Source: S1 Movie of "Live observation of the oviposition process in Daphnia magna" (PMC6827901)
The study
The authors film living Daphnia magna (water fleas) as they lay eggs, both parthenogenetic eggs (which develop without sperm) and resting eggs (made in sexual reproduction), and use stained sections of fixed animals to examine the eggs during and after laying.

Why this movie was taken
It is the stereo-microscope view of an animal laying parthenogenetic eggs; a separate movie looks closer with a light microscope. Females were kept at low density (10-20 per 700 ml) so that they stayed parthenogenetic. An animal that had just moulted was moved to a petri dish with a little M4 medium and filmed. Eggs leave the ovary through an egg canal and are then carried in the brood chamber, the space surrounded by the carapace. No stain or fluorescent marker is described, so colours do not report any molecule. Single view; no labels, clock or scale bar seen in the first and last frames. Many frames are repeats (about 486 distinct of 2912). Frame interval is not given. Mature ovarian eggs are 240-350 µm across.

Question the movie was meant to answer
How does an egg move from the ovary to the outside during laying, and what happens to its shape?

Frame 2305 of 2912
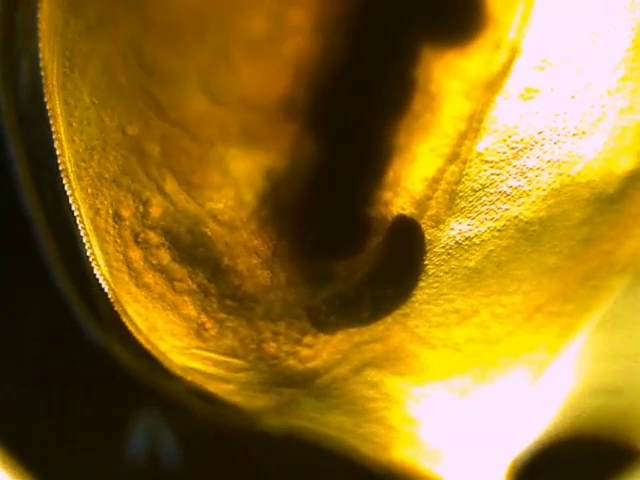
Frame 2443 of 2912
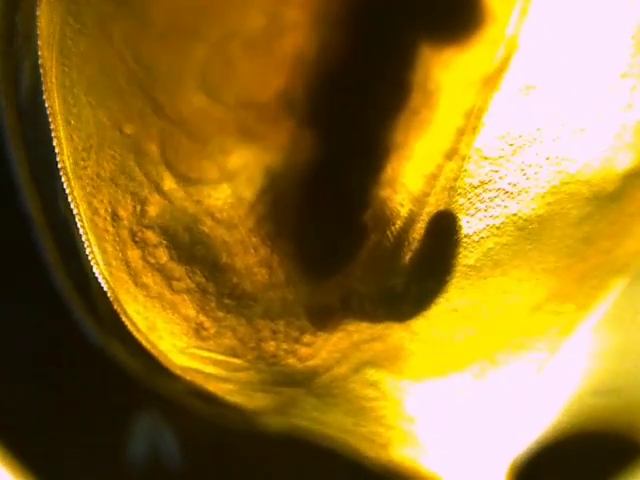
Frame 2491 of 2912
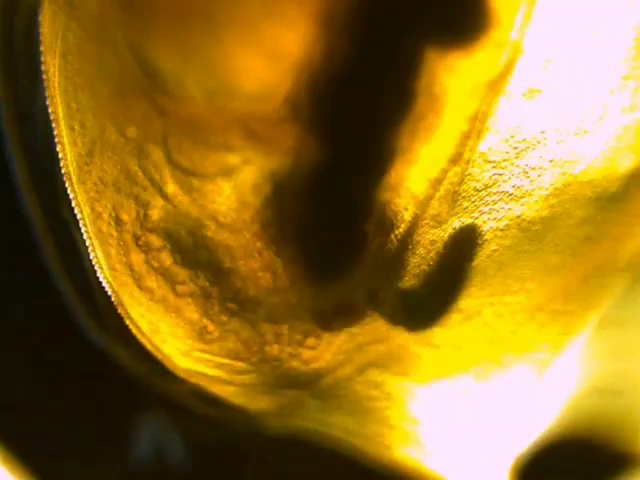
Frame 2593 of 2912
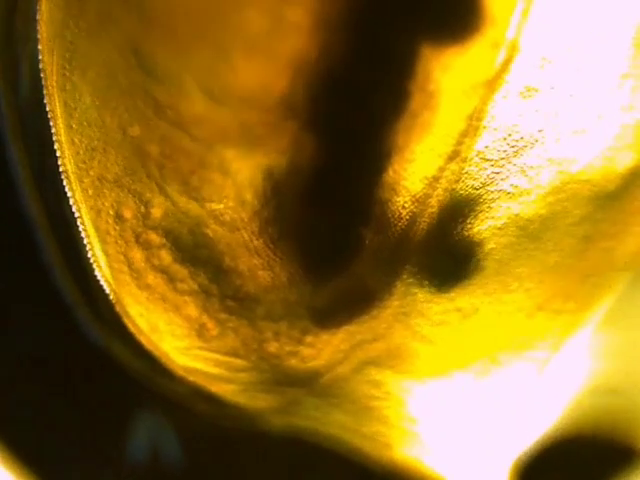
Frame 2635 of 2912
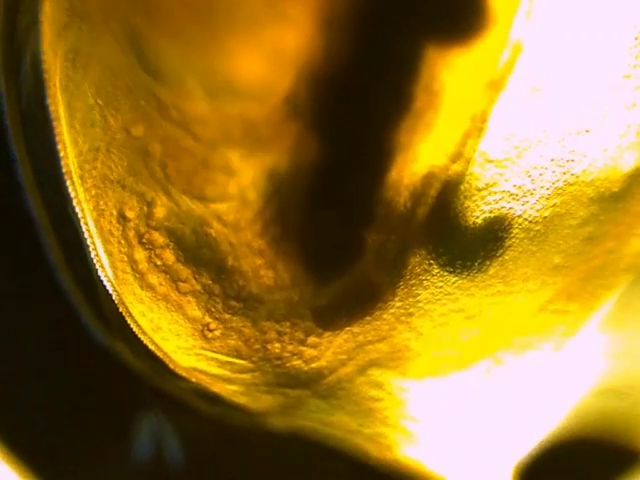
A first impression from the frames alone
The next oocyte's yolk appears to jump into the emptied ovary tip as the first egg's tail clears. Seen: the hindmost compartment drains gradually over many hundreds of frames. At 2305-2329 the opaque yolk ahead of it still ends in a blunt, flat face above a translucent remnant, and by 2412 opaque yolk fills the pointed tip. The first egg bends into a J and striped trunk tissue is exposed in the same window. Inference: the canal or the tail plugging it may have held the queue under load, so that clearing it let the next oocyte advance quickly. This would be a natural handover mechanism that keeps eggs in single file. A change of body pose at the same moment could produce part of the same picture.

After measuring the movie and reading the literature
Next egg front jumps as predecessor leaves ovary
In the one handover filmed in a water flea laying eggs, the front of the next egg crept down as the first egg drained, then moved its last 10-15 micrometres (estimated) in a fraction of a second, while the first egg's tail was still in the outlet.

A Daphnia lays its clutch by squeezing large yolky oocytes one after another through a narrow canal. The question was whether the second oocyte jumps into the emptied ovary tip, and whether the departing egg had been holding it back. There is one handover to judge (1 of 1); the three other movies cannot test it. More handovers, true time stamps and a view of the ovary wall are missing.

The jump is seen. As the first oocyte drains, the front of the next follows at 0.25-0.35 px per 6 frames, then moves 6-9 px between sampled frames 2356 and 2361 on the middle and right axes. On the middle axis no other step from 2231 to 2900 exceeds 3.5 px, and tissue around it moved at most 0.18 px. By the figure's scale and clock that is about 10-15 um in about 0.2 s (inferred).

Several measurements limit this. The left axis moved only 3.7 px and went on over the next samples; two of four measures kept a slope like the earlier one afterwards. A stricter dark-area threshold did not single out the step. Most of the approach was gradual. The whole image brightened one sample earlier, so a short cut is not excluded.

The proposed cause needs correcting. The first egg's tail still filled the outlet at 2361-2411 and separated around 2490-2521, so clearing the tail cannot have released the queue. What ended at the jump was the thin remnant of the first oocyte inside the ovary. The laid egg's largest area gain falls in the same step, though only moderately above others and after its growth had already sped up. The simplest reading, untested, is that the last remnant leaves, the gap closes and the next oocyte bulges into it. A contraction of the unseen ovary wall would look alike. A new body at the outlet grows from about 2400-2440; it looks like the second egg.

Resting eggs, which have no follower, were not a clean control: in S3 the last bulb vanishes within three frames while the animal moves about 12 px, and S4 shows no clear final snap.

The source paper pictures the states around the event (Fig 1A) but never mentions the next oocyte. Searches found no other live record of egg passage in Daphnia. The closest other organ is the worm spermatheca. This is one small, measured event, enough to justify filming whole clutches with time stamps, not a mechanism.

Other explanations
Contraction of ovary wall or trunk (about 25%). For: yolk face and egg edge advance together; egg output had already sped up. Against: surrounding tissue moved at most 0.18 px, but the wall itself is not resolved.
Short cut or dropped frames making steady advance look sudden (about 12%). For: brightness step at 2351-2356; two of four axes keep the old slope afterwards. Against: the brightness step is one sample before the face step; gut-region brightness is similar across 2356-2361 (212.9, 205.4), though that is weak evidence.
Body pose or focus (below 4%). Against: landmarks still.
Tail as a plug whose clearing releases the queue (below 3%). Against: order of events.
Codec refresh of dark blocks (below 2%). Against: contour is smooth, crosses the block grid, and the egg edge moves too.

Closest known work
Nearest opened: PMC6827901 (source). Same movie; Fig 1A shows the remnant shrinking and gone. Left as new: the follower's position over time, its single fast step, and that the step precedes the tail's exit from the outlet. PMC3445449 (passages opened): D. magna transgenic line, ovulation as time zero; no egg passage in the passages read. PMC3650001 (passages opened): C. elegans oocytes pass one at a time through a contractile spermatheca with valve calcium pulses; serial transfer in a different organ, no queued-oocyte advance in the passages read. PMC4335033, PMC11567896 (abstracts only): Drosophila and mouse follicle rupture. Eight searches found no other live egg passage in Daphnia; openly licensed titles and abstracts only, so older cladoceran work is not covered.

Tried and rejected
Drift or pose: five-window registration, rejected. Codec refresh: block check, rejected. Brightness step: normalised, step persists, but a cut is not excluded. Mid-38 and mid-45 pre-step slopes discarded because they switch from remnant to face. Strict area threshold did not single out the step. Left axis gave a smaller, more gradual step. S3 as no-follower control: inconclusive, animal moved. A check failed on memory; its S3 part was redone in a check.

